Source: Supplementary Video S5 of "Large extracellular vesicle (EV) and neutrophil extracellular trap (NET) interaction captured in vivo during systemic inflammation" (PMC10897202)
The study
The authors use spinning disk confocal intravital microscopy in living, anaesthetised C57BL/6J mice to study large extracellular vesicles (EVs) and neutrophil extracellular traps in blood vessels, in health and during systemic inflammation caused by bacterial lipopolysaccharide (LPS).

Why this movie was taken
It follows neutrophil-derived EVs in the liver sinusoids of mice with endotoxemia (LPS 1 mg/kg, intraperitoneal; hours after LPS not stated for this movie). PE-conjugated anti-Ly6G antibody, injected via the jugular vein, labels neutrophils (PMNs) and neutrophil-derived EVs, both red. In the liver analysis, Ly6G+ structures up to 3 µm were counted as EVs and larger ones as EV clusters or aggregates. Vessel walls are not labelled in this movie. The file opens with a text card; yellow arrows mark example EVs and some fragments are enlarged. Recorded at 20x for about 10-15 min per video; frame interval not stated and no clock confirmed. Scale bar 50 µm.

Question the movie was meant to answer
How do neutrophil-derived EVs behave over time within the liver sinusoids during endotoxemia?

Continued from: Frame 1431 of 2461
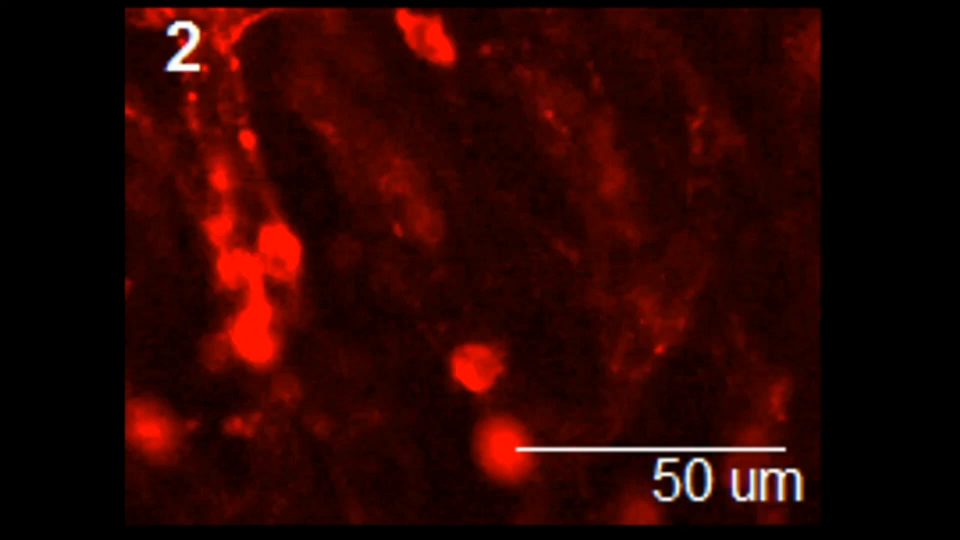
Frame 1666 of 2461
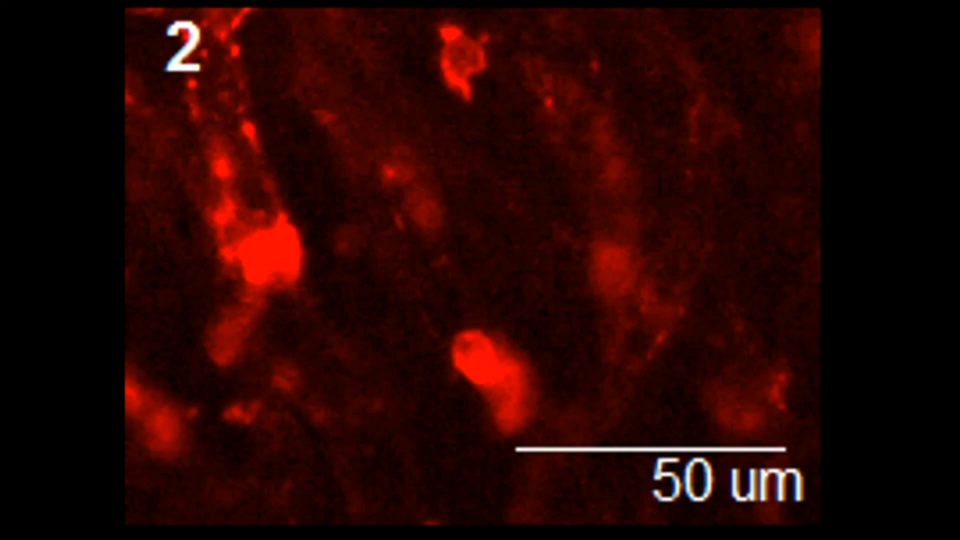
A single EV now travels by stops and starts along a probable sinusoid, strong evidence for slow EV movement with repeated holding. This particle, about 1–2 µm across, first sits beside a retained neutrophil and shifts only 2–3 µm for some time. It then leaves, moves in short runs broken by pauses, and covers about 27 µm in all before merging with dim signal at the far end. It passes two EV-sized dots that stay put, so tissue drift cannot explain the movement. Long halts between short runs suit rolling or re-tethering through brief contacts with the endothelium better than even flow, but carriage by an unlabelled cell remains possible, and rotation is not resolved. Starting beside a neutrophil does not show that the cell shed it.

The neutrophils mostly crawl or reshape over shorter distances. The dumbbell's lower lobe draws up into the compact neutrophil beside the beaded strands, which largely stay in place; this fits contraction of a stretched cell or two cells overlapping. Below it, a dimmer, probably deeper neutrophil lengthens. Elsewhere, a rounded neutrophil elongates toward its neighbour until they overlap, and another shifts about 8 µm while extending short protrusions.

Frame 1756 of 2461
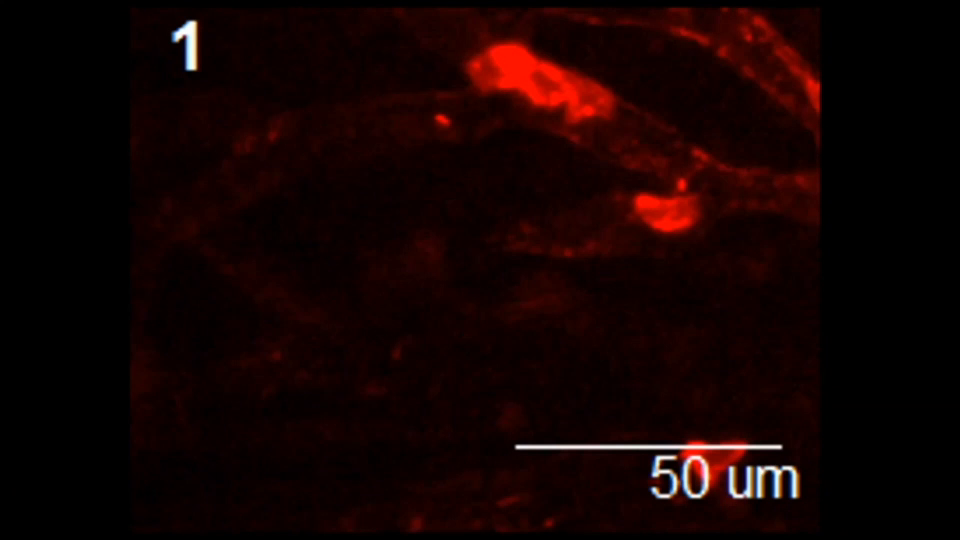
In another field of endotoxemic liver, neutrophils are again numerous, and individual cells keep migrating while others stay put. Two overlapping neutrophils part in opposite directions, their spacing growing from about 20 to 30 µm; opposed movement suggests crawling rather than shared flow. In region 2, an elongated neutrophil becomes forked, with a thin extension nearly 20 µm long, then rounds up as it shortens and disappears. No fragment is evident, so this fits retraction of a uropod or tether rather than EV release.

The view then enlarges region 1, probably replaying earlier footage. A mottled Ly6G-positive body about 28 µm long lies along a sinusoid, either one stretched neutrophil or two in contact. Fine beaded edges curve around dark islands, probably hepatocyte plates, again suggesting EVs or scavenged antibody along the lining. Two EV-sized particles, about 2–3 µm, stand out: one apart from the cells, the other beside a compact neutrophil. Whether either is tethered, rolling or newly shed cannot be judged yet.

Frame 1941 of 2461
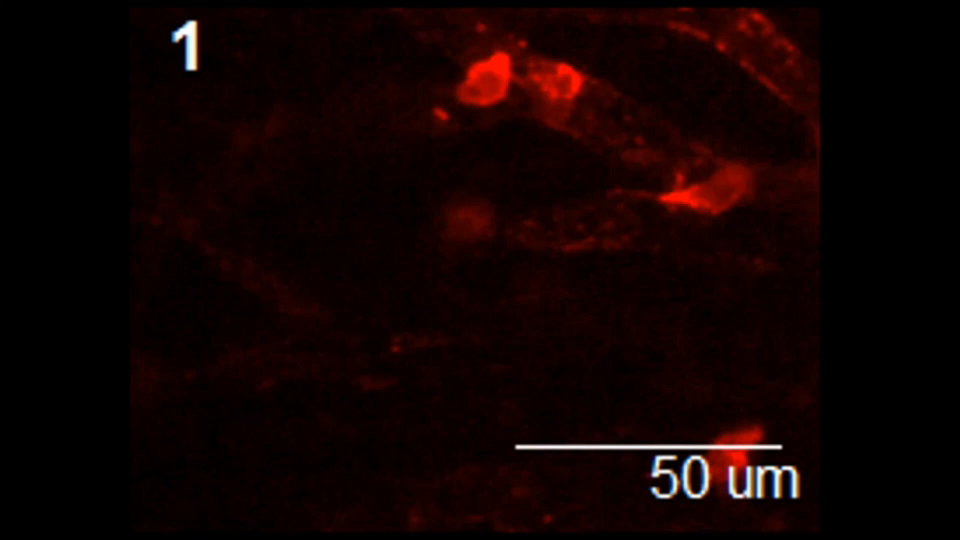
One EV moves in stop-and-go fashion and then lodges against a held dot, a full sequence of transport and capture. The faint particle, about 2 µm across, covers roughly 20 µm along a probable sinusoid in runs of up to about 5 µm with pauses, and reaches an EV-sized dot that had not moved. Two dots then sit side by side there, and the outer one later creeps about 5 µm farther while the first stays fixed. Nearby dots keep their places, so drift cannot explain it. Adhesive rolling followed by tethering fits well.

A later mark shows a different behaviour. A broader particle appears near the start of the same path, and by the next sampled view a similar one lies about 45 µm farther on, then nothing. If it is one particle, it is carried by flow, far faster than the halting EV.

Two other EVs look tethered: one stays fixed apart from the cells, and the other holds its place while the compact neutrophil crawls about 8–9 µm past it, drawing out a tapered tail. The mottled body separates into at least two neutrophils, and the far one then shortens. A dim, probably deeper neutrophil creeps about 8 µm and brightens, as if approaching the focal plane.

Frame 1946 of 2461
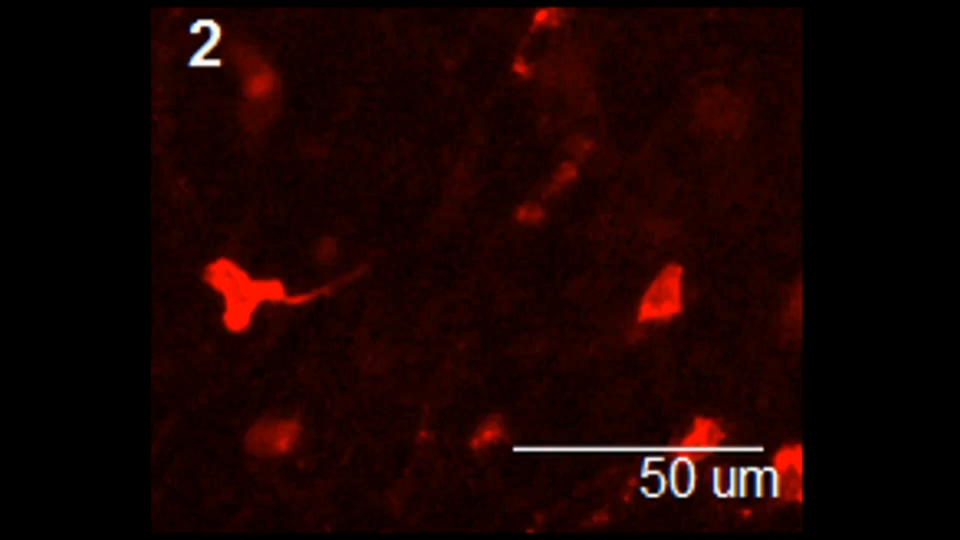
The view moves to the second enlarged region of this field, so the differences show another site, probably replayed from earlier footage. The forked neutrophil seen before is now resolved as one cell with three blunt lobes, about 15 µm across, still joined to a thin membrane strand roughly 17 µm long and 1–2 µm wide. The lobes may reach into branches at a sinusoid junction; the strand is probably a stretched uropod or an adhesive tether anchored to the endothelium. In other inflamed vessels, such tethers can break from neutrophils and release elongated fragments, but this one is unbroken, and earlier it seemed to retract.

A faint, blurred body about 5 µm across beside the strand is probably out of focus and not visibly attached. Elsewhere, Ly6G-positive pieces about 3–6 µm long line up over some 17 µm, cluster-sized by the authors' cutoff, and probably share a sinusoid. Whether they are held or moving cannot be judged yet.

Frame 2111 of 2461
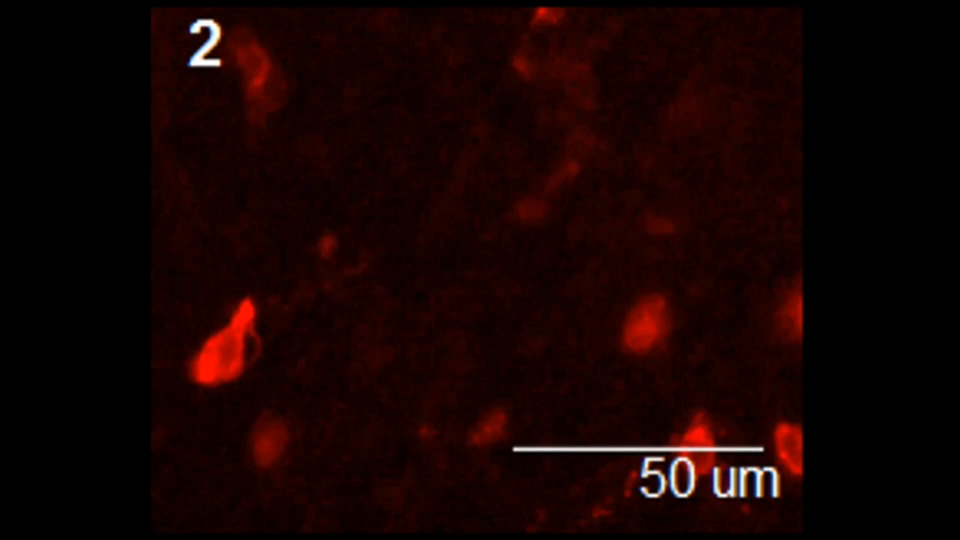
The tethered neutrophil frees itself by crawling, and its strand is the best candidate so far for fragment formation. The upper lobes withdraw while the lower one swells into the leading end, and the body moves about 11 µm away with the strand still attached. The strand then collapses abruptly, and a thin loop appears against the cell at the same moment, leaving only faint, beaded traces along the old path. The neighbouring body and the lined-up pieces do not dim at that moment, so focus alone is unlikely and rupture with recoil fits better. In flow chambers, broken tethers of rolling neutrophils sometimes stay on the cell as slings [PMC4928115]; the loop could be similar. No fragment is seen moving off.

EVs pass nearby in stop-and-go fashion. One about 2 µm across covers nearly 50 µm in unequal steps. The later marked one moves about 8 µm, halts, then continues, some 19 µm in all, and is lost beside a retained neutrophil. The two travel in nearly parallel directions, as shared flow would give, while the pauses suggest brief adhesion.

The blurred body beside the strand only sharpens in place, so it was not shed from it. The lined-up pieces hold their place and are probably adherent clusters. The retained neutrophil rounds up and shifts about 6 µm.

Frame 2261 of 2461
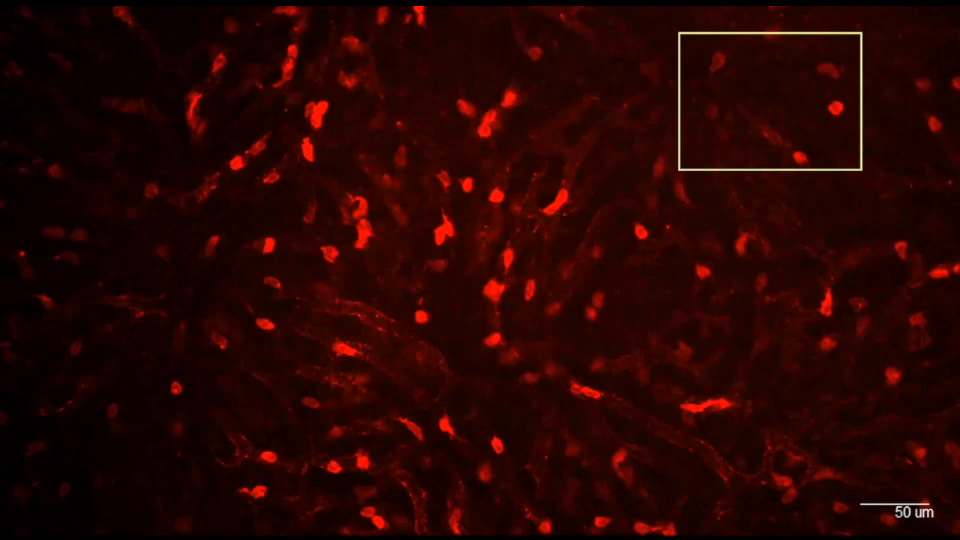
In another field of endotoxemic liver, neutrophils patrol the sinusoids while most Ly6G-positive material stays held. One elongated neutrophil crawls at a nearly even pace, covering about 60 µm among beaded strips that keep their places, so it probably travels a sinusoid lined with EVs or scavenged antibody. Another draws away from a small group, briefly joined by a thin neck, then separates with no fragment evident. Elsewhere, neutrophils line up and merge into a stretched body about 35 µm long that shortens while a thin upper tail persists, as contact followed by contraction would produce.

A retained neutrophil barely moves. EV-sized dots just beside it also remain; they could be shed or trapped there.

The strips converge toward a dark central area, perhaps a larger vessel. Lining and neutrophil signal both dim gradually across the field, suggesting bleaching or focus drift rather than EV release. Within the boxed region, two neutrophils crawl in from different sides while another stays put. One of them ends with its body against the tip of a granular strip, probably sharing its sinusoid. EV motion cannot be judged yet.

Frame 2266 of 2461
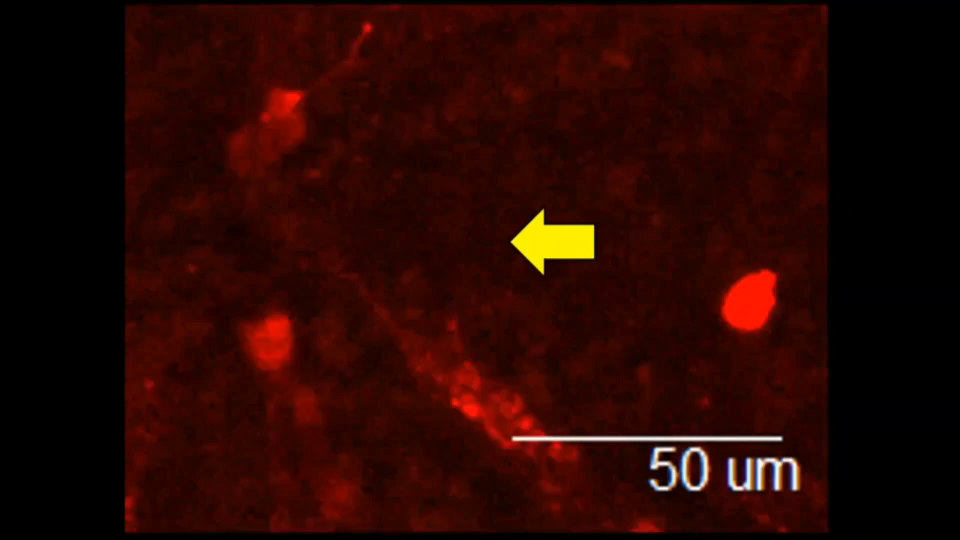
The view enlarges the boxed sinusoids of this field, probably replaying earlier footage: the retained neutrophil, a compact cell about 10–11 µm across, is in place, but the two that crawled in during the wider view are absent. The differences are therefore not a new response.

Ly6G-positive material here is packed into one stretch of vessel. A granular strip about 35–40 µm long and 9 µm wide, a plausible sinusoid width, resolves into dots mostly 1–3 µm across, tapering to a thin line at one end. The same strip is fainter but still present late in the wider view, so it is probably held, as adherent EVs or as antibody-bearing material within endothelium or a Kupffer cell.

A dimmer neutrophil trails a strand roughly 18 µm long, tipped by a 2 µm bead. This is probably a stretched uropod or tether and could yield an EV, but it looks unbroken.

No clear EV is visible yet at the authors' mark, so EV motion cannot be judged.

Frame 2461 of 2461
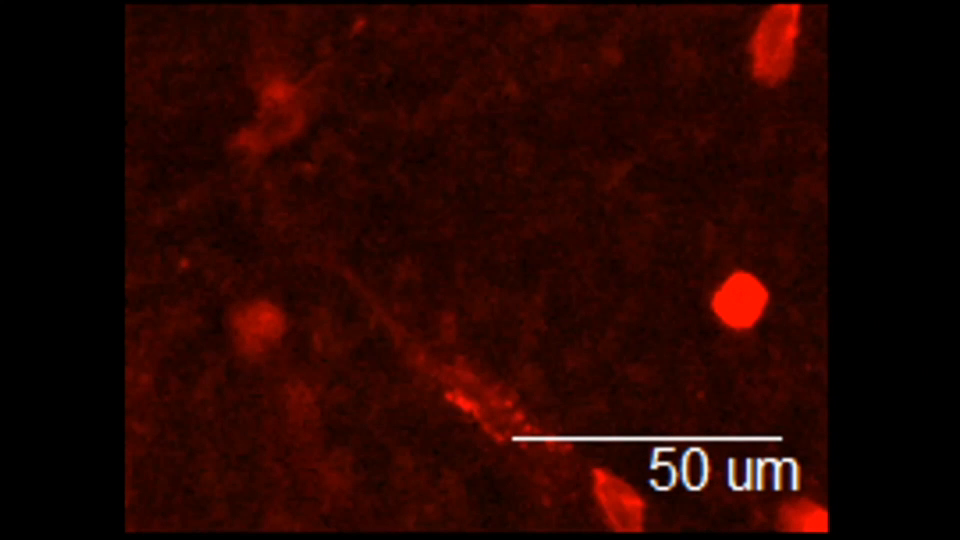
EVs move through this stretch of sinusoid in quick hops and brief halts, while the larger store of Ly6G-positive material stays held. One particle, about 2 µm across, appears about 10 µm from the retained neutrophil and moves away from it, pauses, then hops on, covering over 20 µm before it is lost. A similar dot nearby holds its place throughout. The unequal steps fit flow interrupted by short adhesive contacts, though rotation cannot be seen. An EV glimpsed earlier lies on the forward line of this path, so both may have used the same sinusoid.

Another EV halts briefly beside a dim, probably deeper neutrophil, shifts about 3–4 µm and vanishes. It appears just after that first glimpse and may be the same particle, but no positions link them.

The granular strip dims without moving, as adherent EVs or captured antibody would under bleaching or focus drift.

The retained neutrophil extends a pointed end, then rounds up without leaving, so it is arrested but active. Late on, other neutrophils enter, one with its tapered end close to the strip, probably crawling along the same sinusoid. The beaded strand fades to a faint tip that stays near its original place; rupture is possible, but no released EV is seen.

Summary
Liver sinusoids are narrow, slow-flow capillaries where neutrophils accumulate after LPS, partly through CD44 binding hyaluronan [PMC4330908]. Anti-Ly6G shows these cells and Ly6G-positive membrane, presumably including shed vesicles. The movie joins four fields and enlarged replays, which run about four times slower than the wide views, without a clock. It is not one continuous response, and speeds can be compared only within enlargements.

Neutrophils were numerous in every field. Some stayed put while others crawled and changed shape, parted from groups (frames 751–901, 906–1426) or moved about 60 µm among beaded strips (2116–2261). Most small Ly6G-positive material, in rows and strips along probable sinusoid walls, held its place. Fewer EV-sized particles moved, typically by stops and starts: a linked pair (391–426), one slowing along a strand (666–706), one arriving beside a cluster and later creeping about 4 µm (1181–1426), one covering 27 µm (1441–1636), one lodging against a held dot (1761–1831), and others passing in hops (2031–2101, 2391–2411). A bulb on one neutrophil was drawn back in (366–526), and another cell's strand probably ruptured (2086–2091). No EV was clearly seen leaving a cell.

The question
Largely answered for movement, partly for rolling. EV-sized particles are mostly held, while a minority alternate between halts, slow travel past stationary dots, and fast hops. Apparent hops of about 30–45 µm between sampled views (666–671, 1891–1896) contrast with slow steps mostly below 6 µm, suggesting carriage by flow interrupted by adhesion. This suits rolling, as the title card states, but rotation, vessel walls and flow speed are not visible, and fast hops could join different particles. The movie itself has no healthy liver. In healthy fields of the paper's Video S4, the same count gave about 30–55 neutrophil-sized bodies per mm², against about 260–380 here, so more neutrophils accompany endotoxemia; whether LPS changes EV movement is untested.

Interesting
Beaded Ly6G-positive material outlines dark islands, probably hepatocyte plates (751–906, 2116–2261). Similar beaded lines follow sinusoids in the healthy liver of Video S4, where neutrophils are few, so this pattern is not specific to endotoxemia. It could be resident EVs, or antibody taken up by endothelium or Kupffer cells. I am confident of the pattern, not its identity. Co-labelling CD31, F4/80 and a second neutrophil membrane marker, with isotype-antibody and neutrophil-depleted controls, would separate these.

One crawling neutrophil's long strand collapsed abruptly as a loop appeared on the cell, leaving faint beads along its path (2086–2111). Nearby structures did not dim at that moment, so rupture is more likely than focus loss. Tether rupture could generate EVs. Confidence is moderate. Fast z-stacks with a genetic neutrophil membrane reporter would test it.

Some EVs lodged beside material that was already held (441–526, 1181–1201, 1761–1831), as if adherent patches captured more vesicles. I am fairly sure of the arrivals, unsure of the mechanism. Faster imaging with labelled plasma and endothelium would compare their speed with local flow; blocking CD44 or β2 integrins would test adhesion.

